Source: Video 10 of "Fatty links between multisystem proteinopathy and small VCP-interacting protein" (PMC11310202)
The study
The authors ask whether SVIP, a small co-factor of VCP, carries fatty acids at its N-terminus (myristate at Glycine 2, palmitate at Cysteines 4 and 7), and whether these affect where SVIP and VCP go in cells and how cells fare with the disease variant R155H-VCP.

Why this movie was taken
It belongs to a live confocal set (60x, 37 °C, 5% CO2) combining wild-type or mutant VCP and SVIP in HEK293T cells. The caption gives R155H-VCP-GFP (green), G2A-SVIP-mCherry (red; Glycine 2 replaced by alanine to block myristoylation) and LysoTracker Deep Red (cyan, lysosomes). Overlap of red and cyan looks white or pink. One merged panel. Unsure: the file may be swapped with the neighbouring Video 11, which uses wild-type SVIP with R155H-VCP and was filmed overnight; the other conditions were filmed the day after transfection. No clock or scale bar is visible, and the frame interval is not given.

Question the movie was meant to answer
Where are SVIP and R155H-VCP relative to lysosomes over time, and what happens to the cells expressing them?

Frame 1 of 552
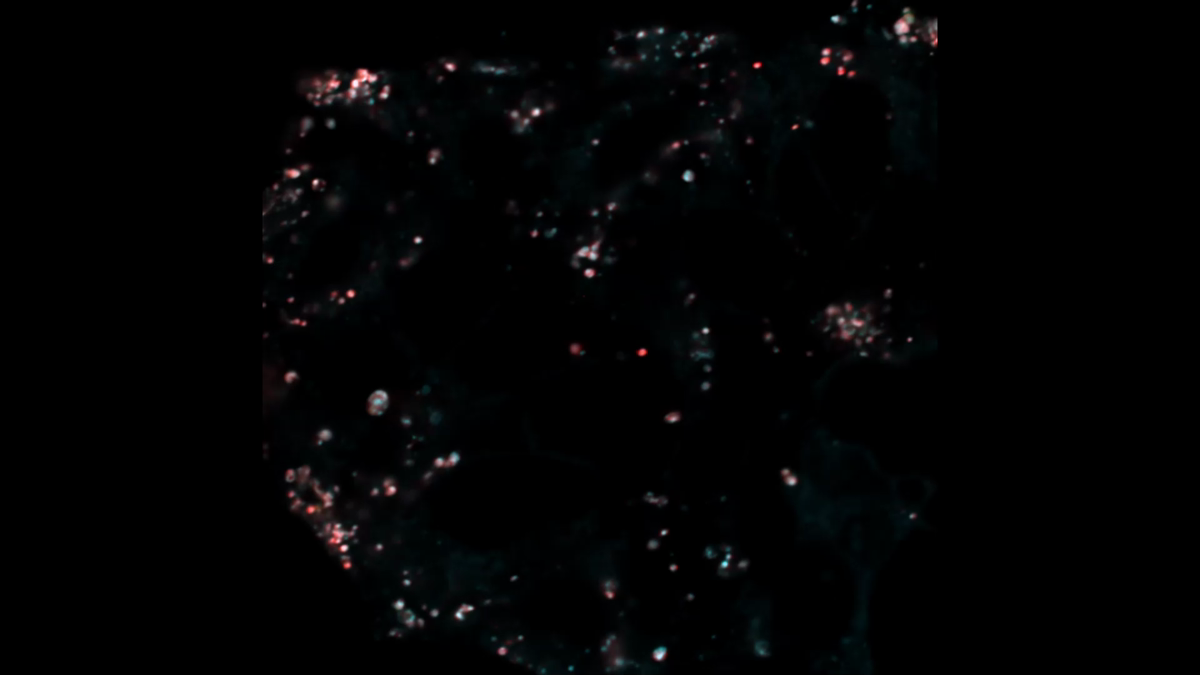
VCP is a hexameric ATPase that pulls ubiquitinated proteins out of membranes and complexes, supporting ER-associated degradation, autophagy and clearance of damaged lysosomes. In other work, R155H, a multisystem proteinopathy mutation, dysregulates cofactors and raises ATPase activity (PMC8347982). SVIP binds VCP's N-domain and is anchored to membranes by myristate. In HeLa cells, extra SVIP moves VCP to the plasma membrane, foci and vacuoles, and the G2A form does not (PMC3164199). G2A-SVIP should therefore spread through the cytosol and leave VCP soluble. The movie tests this against LysoTracker-marked acidic organelles.

At the start, the HEK293T cells hold SVIP-mCherry mainly in vesicles, most of them also LysoTracker-positive, clustered or scattered around dark areas that are probably nuclei. A few puncta carry mostly SVIP, others mostly LysoTracker, so the lysosomal population is mixed. One enlarged vesicle has a ring-like outline, possibly a swollen endolysosome. R155H-VCP-GFP is barely detectable as a separate signal.

This pattern is not what G2A gives in the same study. With wild-type VCP, G2A-SVIP fills the cytosol and, in strong expressers, the nucleus (Video 9), while wild-type SVIP sits in vesicles (Video 8); the file labelled Video 11 has the diffuse pattern. A file swap is therefore likely, so these cells probably carry wild-type SVIP. Acid-stable mCherry left in lysosomes after degradation could add to the vesicular signal. One frame cannot reveal cell fate.

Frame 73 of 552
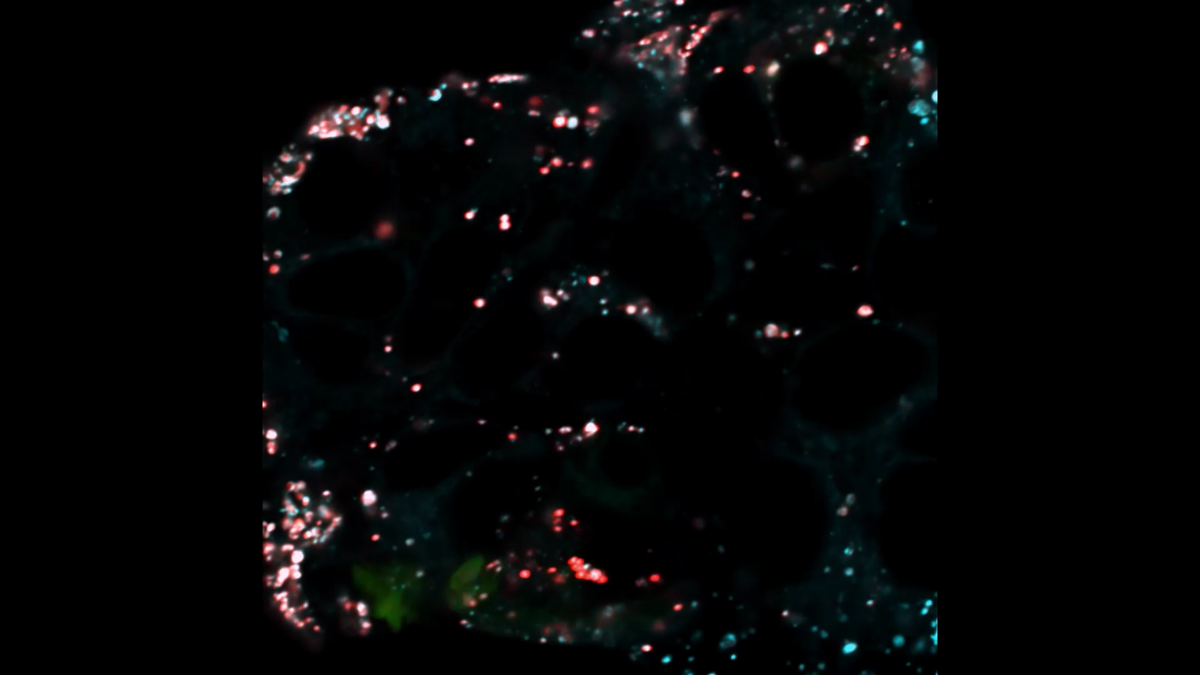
R155H-VCP becomes visible in at least two cells, as a pool largely separate from the SVIP vesicles. In one, its GFP is faint along the margin about midway through the interval, then fills a lobed patch and finally two beside that cell, smoothly and with few puncta. In a neighbour, a fainter band of GFP comes to surround a dark, probable nucleus. This fits soluble, cytosolic VCP, in the first cell within thin protrusions or blebs. Rising expression probably explains the gain, although cells entering the focal plane could contribute.

In the same area, SVIP accumulates in clustered puncta with little LysoTracker. They may be non-acidic endosomes, lysosomes that have lost their acidity, or SVIP aggregates. Elsewhere SVIP still coincides with LysoTracker and most vesicles brighten, probably from continuing synthesis and delivery, while a neighbouring region holds mainly LysoTracker vesicles, so lysosomes there carry little SVIP.

The lysosomes remain mobile: one interior cluster loosens and disperses, while peripheral clusters persist. The large ringed vesicle, seen early to contain smaller bodies, is no longer identifiable. No cell clearly dies.

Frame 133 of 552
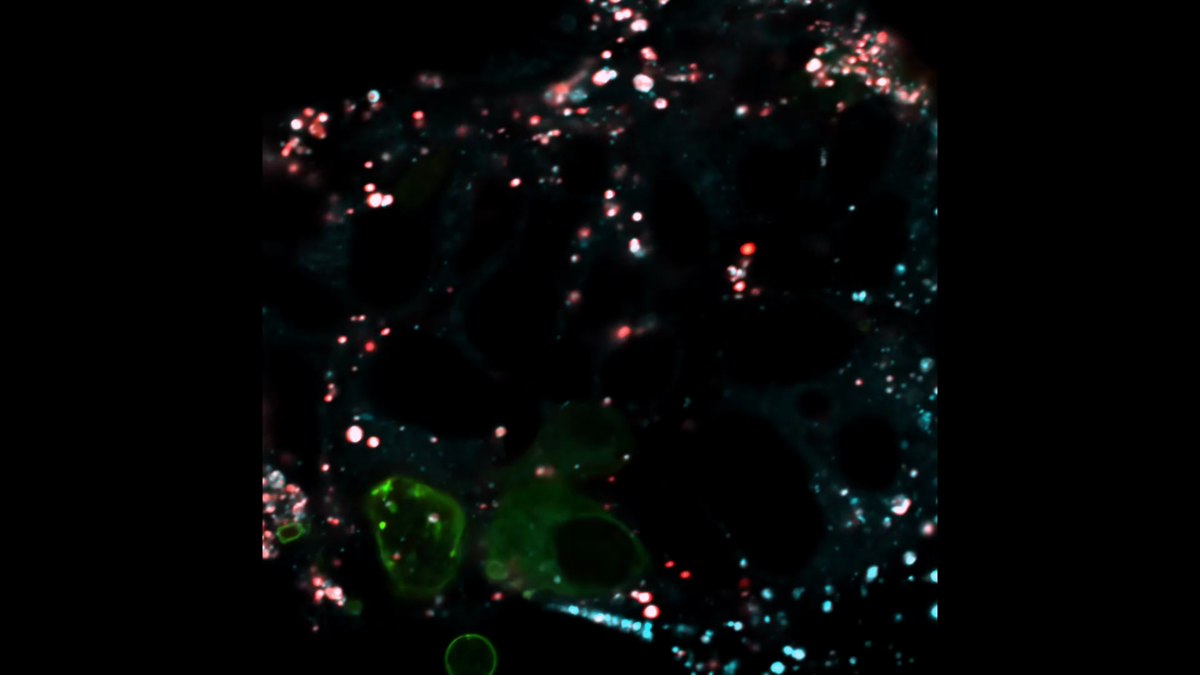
R155H-VCP now occupies two pools: diffuse cytoplasm around dark nuclei, and the cell edge. One expressing cell ruffles and blebs at its margin, becomes a large rounded body with a GFP-lined edge and a still-visible nucleus, then folds its surface and extrudes hollow-looking blebs. It ends compact, with no clear nucleus in this plane, and a GFP-rimmed sphere lies outside the cells, possibly shed or still attached out of focus. Cortical contraction probably drives the blebbing. The cell may be dying, but its LysoTracker-positive vesicles show that some organelles remain acidic, and the neighbouring GFP-positive cells stay intact.

The earlier reading of purely soluble VCP needs revising, because the rims suggest membrane or cortical association. In this cell a dim, diffuse SVIP signal accompanies VCP in the cytoplasm, about twice as much per VCP as in its neighbour, and it is only slightly higher at the rim. SVIP tethering is therefore neither shown nor excluded; in HeLa cells SVIP moves VCP to the plasma membrane yet only partly overlaps it there (PMC3164199). Most VCP, including a few bright puncta, remains separate from lysosomes, while vesicular SVIP still coincides with LysoTracker. The SVIP-only cluster has dispersed, and low-SVIP lysosomes now line a nearby cell margin.

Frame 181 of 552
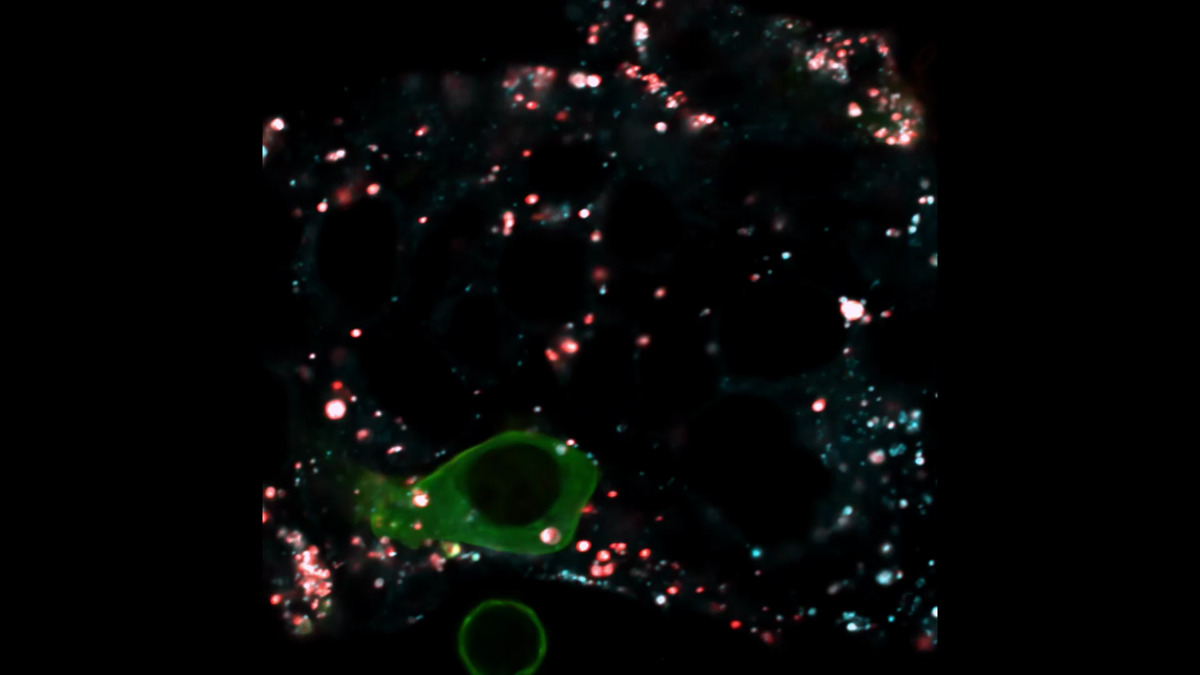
The blebbing R155H-VCP cell breaks up and is lost from this plane. Its compact body becomes two joined, nearly empty GFP-rimmed sacs holding a few SVIP puncta, then a single thin shell, an arc and finally nothing. This looks like terminal collapse with membrane rupture, although debris drifting out of focus could contribute. VCP persisting on hollow shells strengthens the case for a membrane- or cortex-bound pool, since soluble protein would fill intact sacs or leak from broken ones.

The adjacent expressing cell survives. Its cytoplasmic VCP brightens around a dark, probable nucleus, and it extends a process toward the vacated space. SVIP–LysoTracker vesicles lie within this cytoplasm without clear VCP rims, so overlap there need not mean recruitment. One vesicle at its lower margin carries VCP, SVIP and LysoTracker together, possibly a VCP-bearing lysosome or engulfed debris.

The outlying sphere vanishes, then reappears larger, suggesting that a mobile body is crossing the focal plane.

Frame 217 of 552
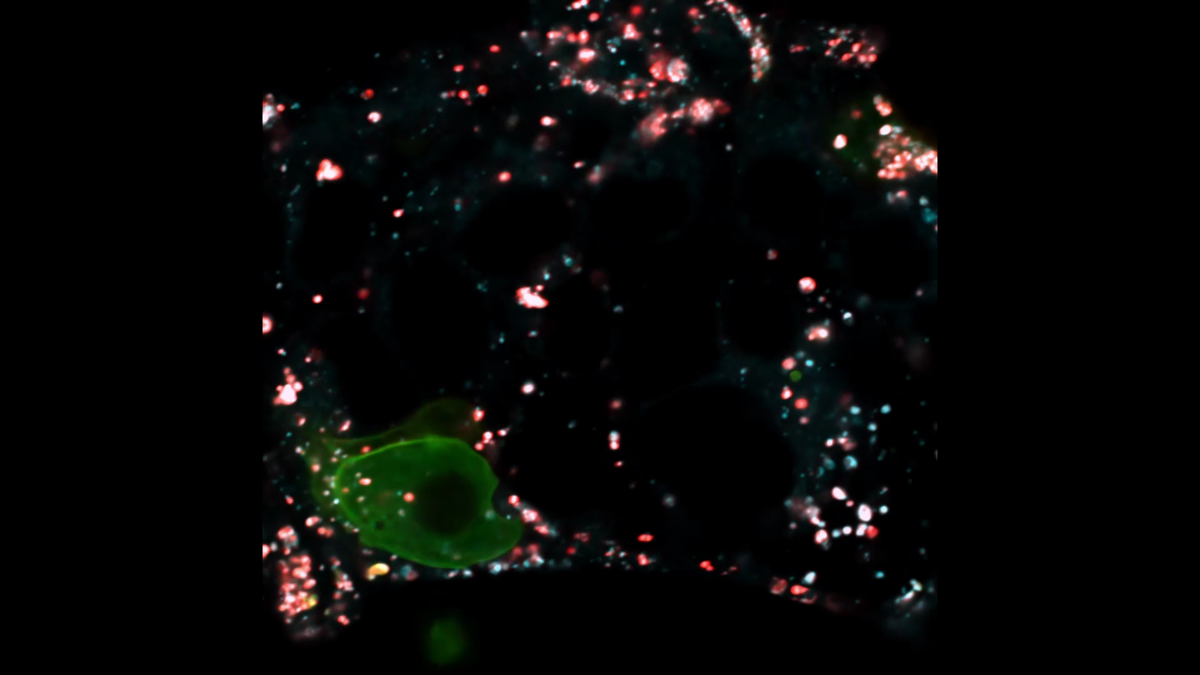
The surviving R155H-VCP cell remodels without following its neighbour into collapse. It pulls in its tapered side, and its body becomes broader and rounder, then indented on the far side. Its nuclear profile shrinks late, probably because the nucleus shifts relative to the focal plane. VCP still fills the cytoplasm, is largely excluded from the nucleus and is stronger along the cell edge, while a few small VCP-free vacuoles appear. Rounding could be early stress or ordinary motility; continued LysoTracker labelling argues against general loss of lysosomal acidity. A dimmer VCP-positive cell or lobe emerges beside it.

SVIP–LysoTracker vesicles spread through the cytoplasm, still without clear VCP rims. The persistent VCP–SVIP–LysoTracker body now appears outside this cell's margin, so it is better read as belonging to a neighbour, perhaps as engulfed debris, though this is unproven. Elsewhere, SVIP-rich clusters grow along the colony's edge. The outlying sphere shrinks, disappears and returns as a blur, supporting movement through the focal plane.

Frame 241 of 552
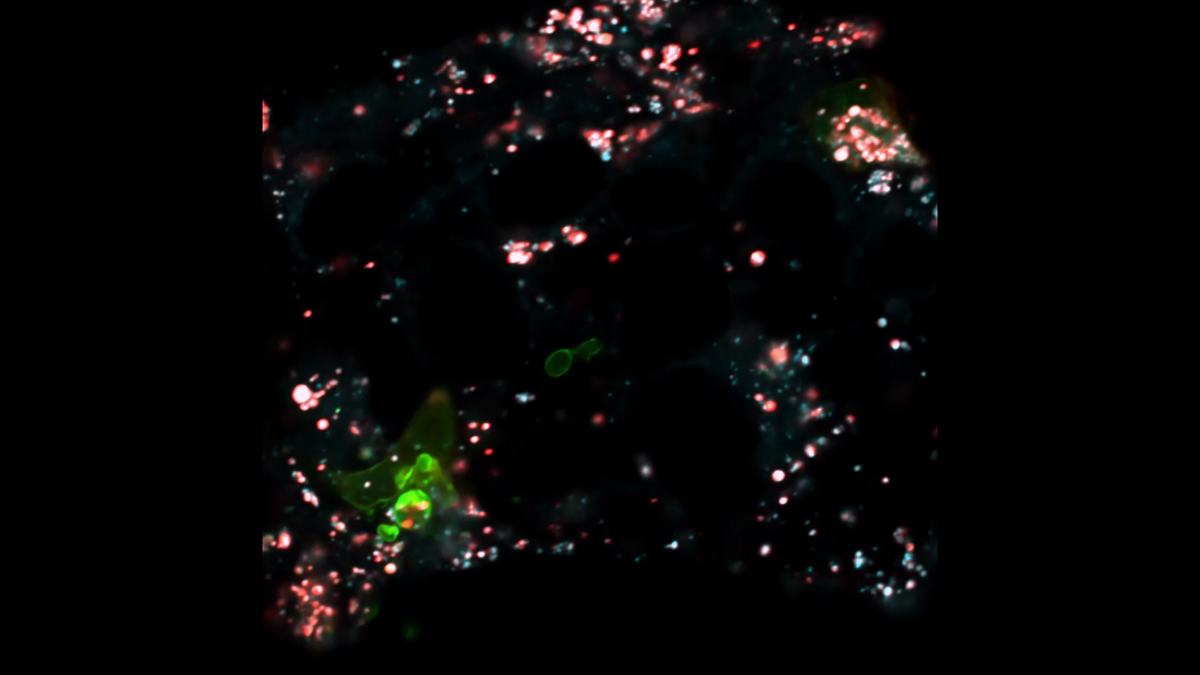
The second R155H-VCP-rich cell now seems to follow its neighbour into collapse, so its earlier rounding and indentation probably marked early failure rather than ordinary motility. Its margin first folds into VCP-bright ridges while the body becomes dim and lobed and its nuclear outline fades. By the end, only compact, bright VCP spheres remain in this plane. This sequence suggests cortical contraction, blebbing and fragmentation, although part of the cell may have lifted out of focus; no marker here identifies the death pathway.

The largest sphere encloses puncta with SVIP and VCP signal but little LysoTracker, possibly lysosomes that lost acidity while acid-stable mCherry persisted. The dimmer VCP-positive cell survives beside the fragments, extending a tapered process, and might be engulfing them. Two joined VCP-rimmed shells appear among interior cells, their source untraced.

Another VCP-positive cell, near the colony edge, stays intact around packed SVIP–LysoTracker vesicles without clear VCP rims, so VCP expression and lysosomal SVIP do not mean immediate collapse.

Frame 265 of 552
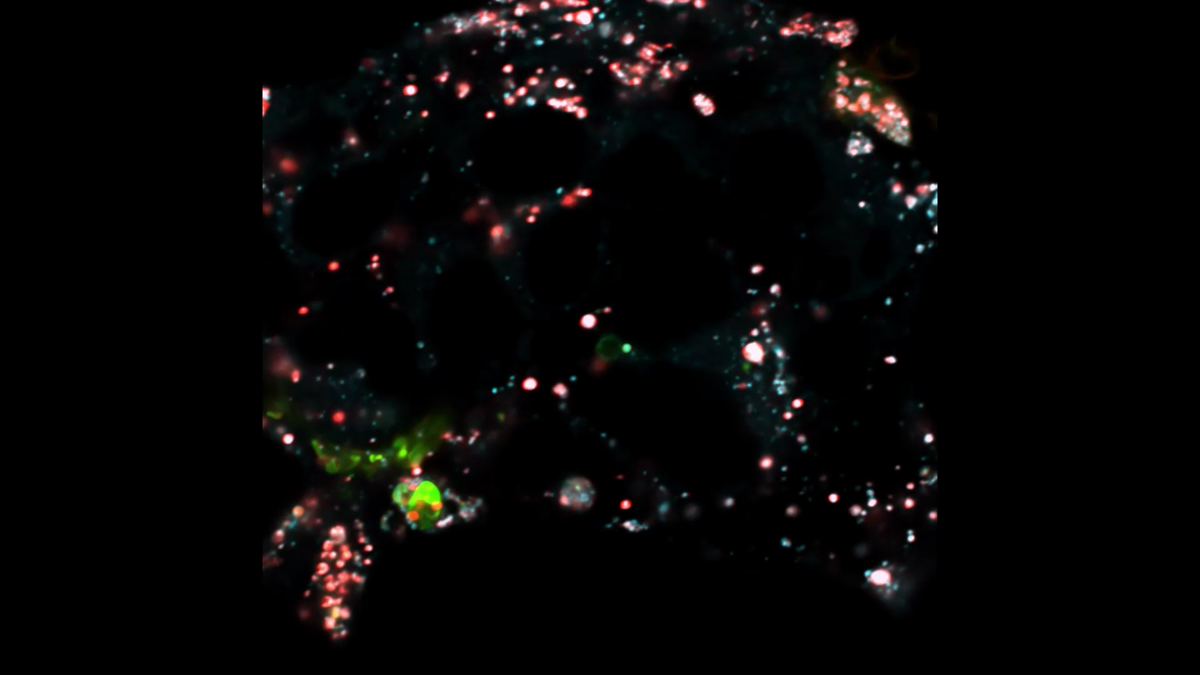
A living neighbour is probably engulfing the dead R155H-VCP cell's remains. LysoTracker-positive vesicles, many with SVIP, gather in an arc against the largest VCP-rich sphere, then nearly surround it. In other cells, lysosomes dock on phagosomes to digest their cargo, but no marker here shows a phagosome membrane, and vesicles above or below the sphere could give a similar picture. The sphere still holds strong GFP and SVIP puncta with little LysoTracker, so digestion or acidification is not yet evident.

The dimmer VCP-positive cell loses its tapered process from this plane and narrows to a band studded with VCP-bright fragments, through its own damage, debris uptake or compression between neighbours. The paired shells among the interior cells dwindle to one faint ring beside a VCP–LysoTracker spot, possibly debris in an acidic compartment.

At the colony edge, the other VCP-positive cell draws its lysosomes into an elongated pack as its diffuse VCP retreats. Faint SVIP-bearing strands appear outside it, perhaps ruffles or retraction fibres and an early sign of trouble.

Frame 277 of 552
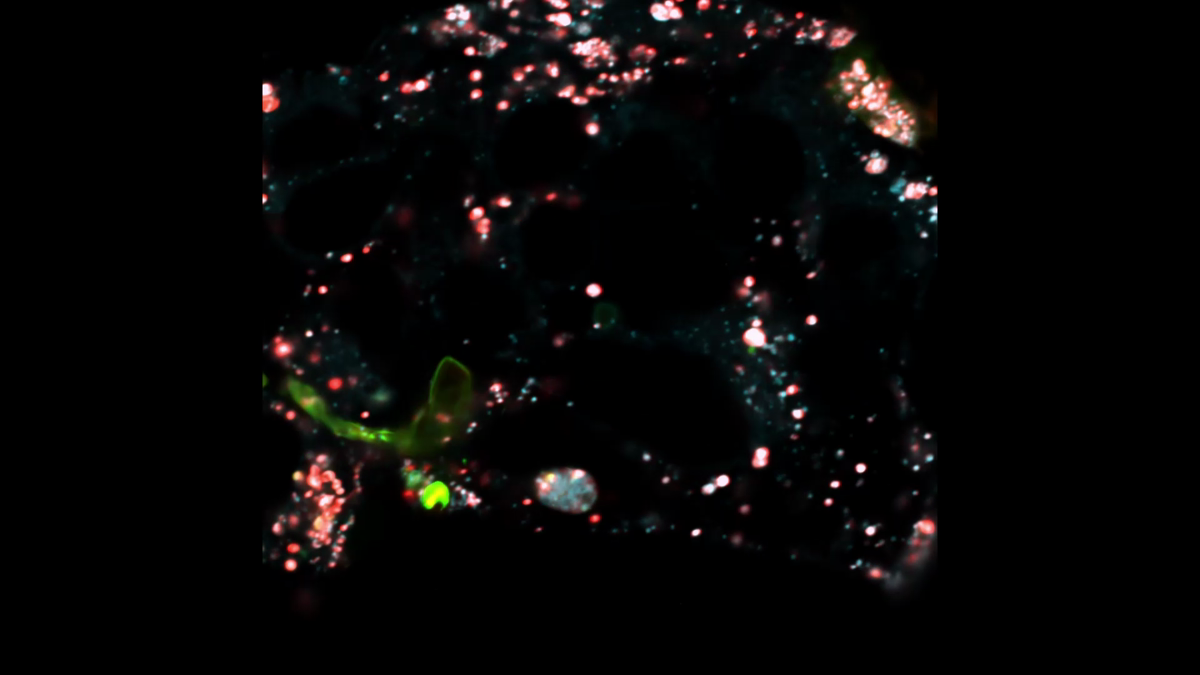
The dimmer R155H-VCP cell is still there and remodelling, so its narrowing was not a one-way collapse. Its ragged band becomes a smoother curved process, and one end swells into a large lobe with a thin VCP rim and faint contents. This could be a bleb or a cell body returning to the focal plane; the rim resembles that of the cells that later broke up, so its survival is uncertain. A few SVIP vesicles lie inside without VCP rims.

The dead cell's VCP-rich sphere is now smaller and notched, with SVIP signal overlapping its VCP, and the LysoTracker-positive arc has loosened into scattered vesicles. The remains may be fragmenting or being digested, but the looser arc weakens the case for engulfment, and a focal shift could shrink the profile. Nearby, a LysoTracker-filled body enlarges, with SVIP and VCP spots at its edge: perhaps a phagolysosome, though its cargo is untraced.

The colony-edge cell keeps its packed SVIP–LysoTracker vesicles, while its outer strands disappear.

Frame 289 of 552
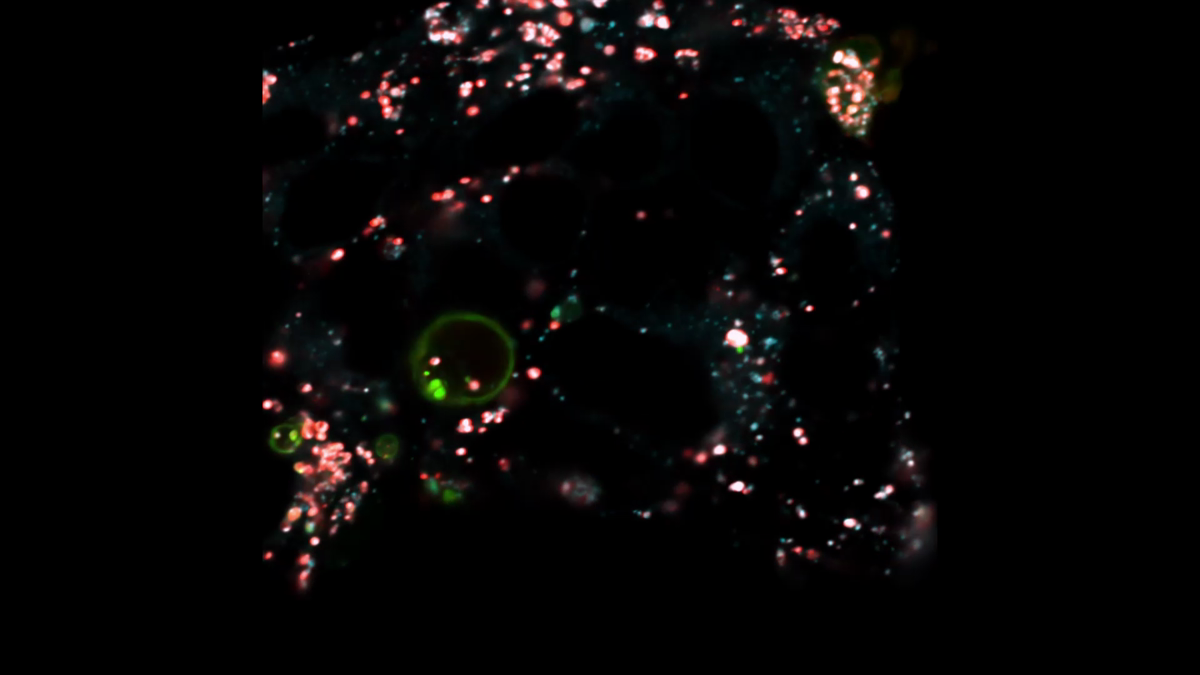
The dimmer R155H-VCP cell now appears to fail like its two neighbours, so its last remodelling was probably a prelude to collapse. Its curved process is gone from this plane, and in its place is a large, smooth sphere with a VCP rim and a much dimmer interior. Dim SVIP follows the same rim, at about half the VCP signal, so SVIP could be holding some of the VCP there, though sharing a membrane does not prove it. Such ballooning suggests osmotic swelling as the membrane detaches from the cortex, with soluble VCP diluted or lost while a bound fraction stays at the rim. A few compact VCP bodies inside may be aggregates or debris. Two SVIP puncta there retain LysoTracker, so some compartments may still be acidic.

Small VCP-rimmed spheres appear beside the neighbour's packed SVIP–LysoTracker vesicles, perhaps shed blebs or engulfed fragments. The older VCP-rich remnant dims and blurs, as does the LysoTracker-filled body; degradation or a focal shift would explain either, leaving the phagolysosome reading unproven.

At the colony edge, lysosomes in the other VCP-positive cell pack into a rounder cluster, and faint lobes carrying both VCP and SVIP protrude outward, possibly early blebbing.

